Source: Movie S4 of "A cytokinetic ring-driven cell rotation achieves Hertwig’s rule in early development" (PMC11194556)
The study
The authors ask how the division axis is set relative to cell shape in early embryos. They use two-cell C. elegans embryos inside the eggshell, mainly the anterior cell (AB), and test cortical pulling forces on astral microtubules and myosin activity.

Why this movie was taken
It is the control (L4440 empty-vector feeding RNAi) for embryos depleted of LIN-5/NuMA, a protein needed for cortical pulling forces. The dissected embryo was mounted under compression, so the AB cell has a long and a short axis in the plane shown. Single panel: GFP::tubulin, which marks the mitotic spindle, in inverted contrast (dark = more signal). LIN-5::ePDZ::mCherry is also present but not shown. Spinning-disc signal from the AB cell is projected onto the dorsal-ventral/left-right plane, a view along the anterior-posterior axis. Which image direction is dorsal-ventral is not stated. The printed clock runs from 00:00 to 02:40 (mm:ss) over 21 frames, about 8 s apart. Scale bar 10 µm.

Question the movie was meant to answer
What are the orientation and length of the spindle in this plane over the recorded part of the AB division, and do they change?

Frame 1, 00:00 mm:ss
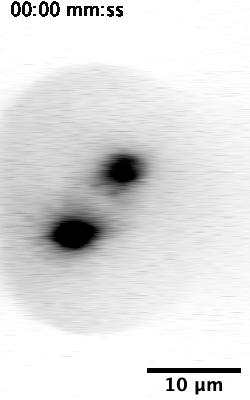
The AB cell is in mitosis, its bipolar spindle already assembled and tilted just under 40° from the cell's long axis. GFP::tubulin concentrates at two poles about 8.5 µm apart, each a centrosome with its dense microtubules, with fainter signal between them where kinetochore and other spindle microtubules should lie. Weak projections reach inward from one pole. This fits a spindle near metaphase or slightly before or after, but chromosomes are unlabelled, so I can't stage it exactly. Unpolymerised tubulin faintly fills the cytoplasm and shows AB to be nearly 30 µm long. Its width can't be measured here: the short axis runs along the line of sight of the microscope, the direction of compression, so the cell fades with depth. Structures also look stretched along that axis, and the deeper pole looks dimmer than it is.

Astral microtubules grow from the poles toward the cortex. From other work, LIN-5/NuMA, held there by GPR-1/2 and Gα, recruits dynein, which pulls on them; in an elongated cell, such pulling, or length-dependent forces in the cytoplasm, can turn a spindle toward the long axis. Cortical myosin flows can also rotate it. Because spindle orientation sets the cleavage plane, the tilt matters for where the daughters end up.

This control keeps LIN-5, so it tests what the intact system does: whether the spindle rotates into alignment, and how much it elongates, for comparison with LIN-5 depletion.

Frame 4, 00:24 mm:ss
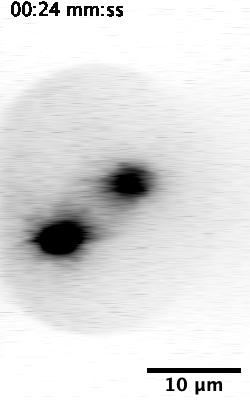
The AB spindle turns away from the cell's long axis over these 24 s, the opposite of simple shape alignment. Its tilt stays within about 5° of the starting value until 00:16, while the whole spindle drifts about 1 µm along the long axis, then rises to roughly 50° by 00:24. Both poles move in that step, the one nearer the cortex shifting most, over 1 µm sideways. Pole separation grows from about 8.5 to 9.5 µm, so the early part of anaphase elongation is possible but not established; a spindle levelling into this plane would also look longer.

A thin tubulin streak, probably an astral microtubule bundle, reaches from the more mobile pole toward the cortex at 00:16, and that pole then moves toward the same side, though not exactly along the streak. Brief, unbalanced LIN-5–dynein pulling on astral microtubules could produce such a jump. Chiral cortical flow is an alternative, but in published AB divisions it was measured from the start of cytokinesis (PMC7394549), probably later than this. One step cannot distinguish transient rocking from lasting reorientation.

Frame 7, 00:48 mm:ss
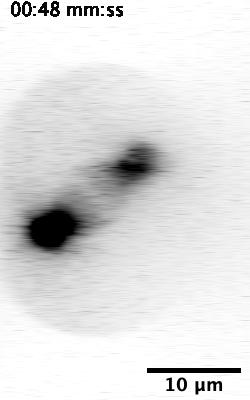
The AB spindle is now lengthening, most likely in anaphase B, while keeping and briefly deepening its skew. Pole separation rises at every step, from about 9.5 to just under 11 µm in 24 s, which makes levelling of a fixed-length spindle a weaker explanation, although this projection hides movement along the anterior-posterior axis. Tilt climbs further, to 56–58° at 00:32–00:40, then eases to about 52°, so the earlier turn was not a single brief rock, and elongation has brought no clear alignment with cell shape.

The whole spindle also shifts just over 1 µm back along the long axis, undoing its earlier drift and returning its midpoint near the cell's centre, as a centring force would do. LIN-5–dynein pulling on astral microtubules probably helps draw the poles apart, though midzone sliding could contribute.

The pole farther from the visible cortex loses tubulin signal and resolves into a dense inner band and a fainter outer lobe. In other C. elegans work, cortical pulling helps deform and disperse the centrosome's outer material as mitosis ends (PMC6684319). An early stage of that is possible here, but a LIN-5-depleted sister embryo also forms a band and outer lobe, so the pattern is not by itself a sign of LIN-5 pulling.

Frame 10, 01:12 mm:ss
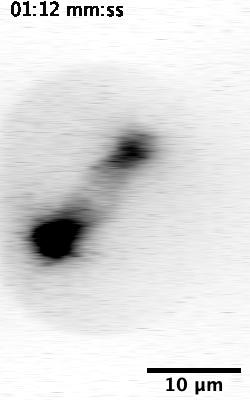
The AB spindle swings back toward the cell's long axis while still elongating, so its orientation is unsettled even in probable anaphase. Its tilt first grows a few degrees, to 55–58°, then drops to about 40° in the last 8 s, close to where it began. Pole separation rises from about 11 to just over 12 µm, mostly late.

The pole farther from the visible cortex does nearly all the turning, travelling 2–3 µm in that step while its partner shifts well under 1 µm. So fast and one-sided a move suggests an imbalance in astral pulling, probably by LIN-5–dynein at the cortex; a uniform turn driven by cortical flow explains it less easily, though shape-dependent cytoplasmic forces could help. The skew that seemed lasting at 00:48 was therefore largely reversed.

That same pole looks diffuse at 01:04, then compact again, weakening my suggestion that its centrosome was dispersing. A faint band of tubulin still joins the poles, consistent with midzone microtubules.

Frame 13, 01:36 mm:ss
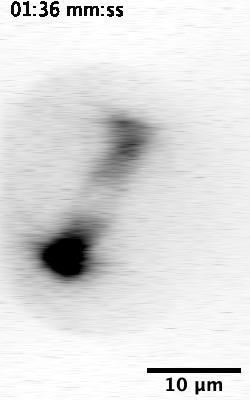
The AB spindle turns closer to the cell's long axis than at any earlier time, again in a sudden step after a pause. Tilt holds near 40° until 01:28, then falls to roughly 30° by 01:36. Pole separation creeps from just over 12 to nearly 13 µm, then reaches about 14 µm in the same step.

This time the pole nearer the visible cortex contributes strongly, moving nearly 2 µm away from that side and toward its end of the cell, while its partner shifts toward the opposite end. Turning and elongation together fit astral pulling toward the two cell ends, probably by LIN-5–dynein, though length-dependent cytoplasmic forces or flow remain possible. Fine astral projections still leave the nearer pole.

The farther pole spreads from 01:20 into a fainter, broad outer cap and lengthens along the cell's long axis. Loosening of the centrosome's outer material could do this, but a LIN-5-depleted sister embryo's pole also lengthens and splits, so LIN-5 pulling need not be the cause; the spread also makes the pole's exact position less certain. Tubulin thins midway between the poles, as expected when half-spindles separate. No furrow is visible, but this view may not show one: in a compressed sister embryo, a furrow seen from the side left no clear notch in the tubulin outline here.

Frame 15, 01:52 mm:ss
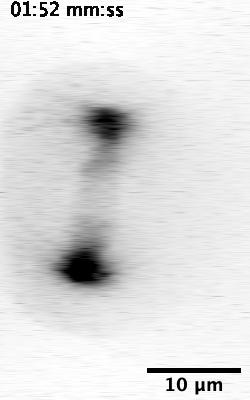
The AB spindle now comes close to lining up with the cell's long axis, and this time it turns steadily. Its tilt falls from about 30° to 18° at 01:44 and about 10° at 01:52. Both poles swing about 2 µm sideways in opposite directions, each also moving toward its own cell end, and pole separation reaches about 16 µm. The midpoint stays near the cell centre.

Such balanced turning fits a torque on the whole spindle better than the earlier one-sided jumps did. As the poles near the cell ends, LIN-5–dynein pulling there probably both aligns and stretches it. Chiral flow could also turn it: in other work, actomyosin flow drove the AB spindle's anaphase skew even after LIN-5 depletion, although mild compression hid the skew in this plane (PMC7394549). Half-spindle tubulin inside the farther pole still slants the old way, at roughly 20°, a bend suggesting that force acts first on the pole.

The farther pole is compact again, so the cap seen at 01:36 was not lasting dispersal. The nearer pole narrows along the long axis and looks wider crosswise, but that is the depth direction, where every pole is blurred, so real flattening by pulling is uncertain.

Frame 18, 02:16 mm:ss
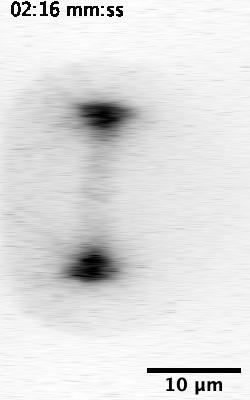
The AB spindle settles into near alignment with the cell's long axis as both rotation and elongation slow. Its tilt falls from about 10° to 6° by 02:00, then stays near 4–5°, while pole separation levels off at roughly 16–16.5 µm. Most of the remaining correction comes from the pole nearer the visible cortex, which shifts about 1 µm sideways. The poles stop with cytoplasm still beyond them, suggesting that outward forces are now balanced or waning rather than blocked by the cortex.

The slanted tubulin inside the farther pole fades and the link between the poles straightens by 02:08, supporting the idea that the poles turned first. That pole thins along the long axis, from over 4 to about 3.5 µm, while its partner becomes flat on its outer face and less intense. This may be late-anaphase centrosome flattening together with normal disassembly. LIN-5–dynein pulling can contribute, but poles in a LIN-5-depleted sister embryo also thin in this direction, and their crosswise width is exaggerated by depth blur, so the shape alone doesn't report pulling. Faint tubulin between the poles is consistent with a midzone.

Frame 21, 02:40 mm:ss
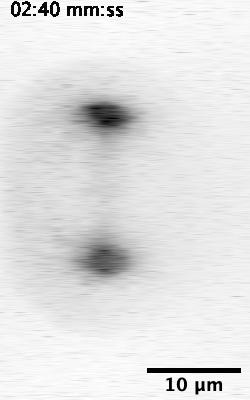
The AB spindle is ending anaphase elongation and lies essentially along the cell's long axis: its tilt falls from about 4° to within 2°. The remaining correction comes mainly from the pole nearer the visible cortex, which drifts just over 1 µm away from that side. Pole separation eases from just over 16 to about 15 µm, mostly by 02:32, with that same pole backing away from its cell end. The likeliest cause is the division axis tilting along the hidden anterior-posterior axis. In a compressed sister embryo filmed from both sides, the poles likewise drew together in this plane while one moved forward and the other back, and AB spindles are known to skew that way (PMC7394549). Relaxation as outward pulling wanes could add to it.

The nearer pole loses tubulin steadily and rounds into a diffuse patch, while its partner dims less. The two now lie at almost the same depth, so a real loss is likely, fitting centrosomal microtubules disappearing at mitotic exit; uniform bleaching alone would not produce the difference. The link between the poles also fades.

With LIN-5 present, the spindle thus skewed to nearly 60°, then aligned as it elongated from about 8.5 to 16 µm. The control alone doesn't show that LIN-5 pulling was required.

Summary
The AB spindle is positioned by forces acting through its poles and cell body. From other work, cortical LIN-5–dynein pulls on astral microtubules, while myosin-driven cortical flows can also rotate the spindle. Here, GFP::tubulin shows a bipolar spindle about 8.5 µm long, tilted just under 40° from the cell's long axis at 00:00. It turned away from that axis, reaching about 50° by 00:24 and 52–59° from 00:32 to 01:04, while elongating past 11 µm, probably in anaphase B.

Alignment then came in steps: back to about 40° by 01:12, 30° by 01:36, then steadily to about 10° by 01:52. Pole separation meanwhile rose to nearly 16 µm. Elongation levelled off at 16–16.5 µm by 02:16. By 02:40 the spindle lay within 2° of the long axis and its projected length had fallen to about 15 µm, probably because it tilted along the hidden anterior-posterior axis. Its poles and the link between them lost tubulin, consistent with mitotic exit. No furrow was visible, but this view may not reveal one.

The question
Both orientation and length change. Tilt goes from about 38° (00:00) to about 52° (00:48), 30° (01:36), 10° (01:52) and near 0° (02:40). Length goes from about 8.5 to 11, 14, 16 and 15 µm in the same frames. The spindle therefore begins oblique and aligns with cell shape during elongation, mostly between 01:04 and 01:52. Two other compressed controls do the same: each holds a tilt of roughly 50–60° early and aligns to within about 10° as it elongates.

The movie answers this clearly for the visible plane of this one embryo. It answers only partly for the spindle in three dimensions, since movement along the anterior-posterior axis is hidden. The short axis lies along the line of sight, so signal fades and blurs with depth, although the pole centres can still be followed. It cannot show which force causes alignment; that needs the LIN-5-depleted and myosin-inhibited embryos.

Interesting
The spindle turned away from the long axis before aligning. Unbalanced pulling, or flow, could compete with shape-dependent alignment early on. I am confident of the motion, unsure of its cause or generality: one other compressed control moved away by a smaller amount, from 47° to 60°, and another showed no comparable turn. Imaging cortical myosin alongside tubulin in several embryos, with flow reduced, would test this.

From 01:44 to 02:00 the farther pole had turned while its half-spindle still slanted the old way. Torque may enter through the asters and bend a compliant spindle. Confidence is moderate. Laser-cutting asters on one side, or labelling chromosomes and midzone, would show whether poles lead.

The nearer pole looked stronger at first, as expected for the shallower one, but ended about 15% dimmer than its partner at almost the same depth. The two centrosomes may therefore lose microtubules at different rates, perhaps because of centriole age or local pulling. Confidence is low, with one embryo and a small difference. Pole banding and flattening can't be credited to LIN-5 pulling, since a LIN-5-depleted sister embryo shows similar shapes. Pericentriolar markers, depth-corrected imaging and centriole-age labelling would test it.

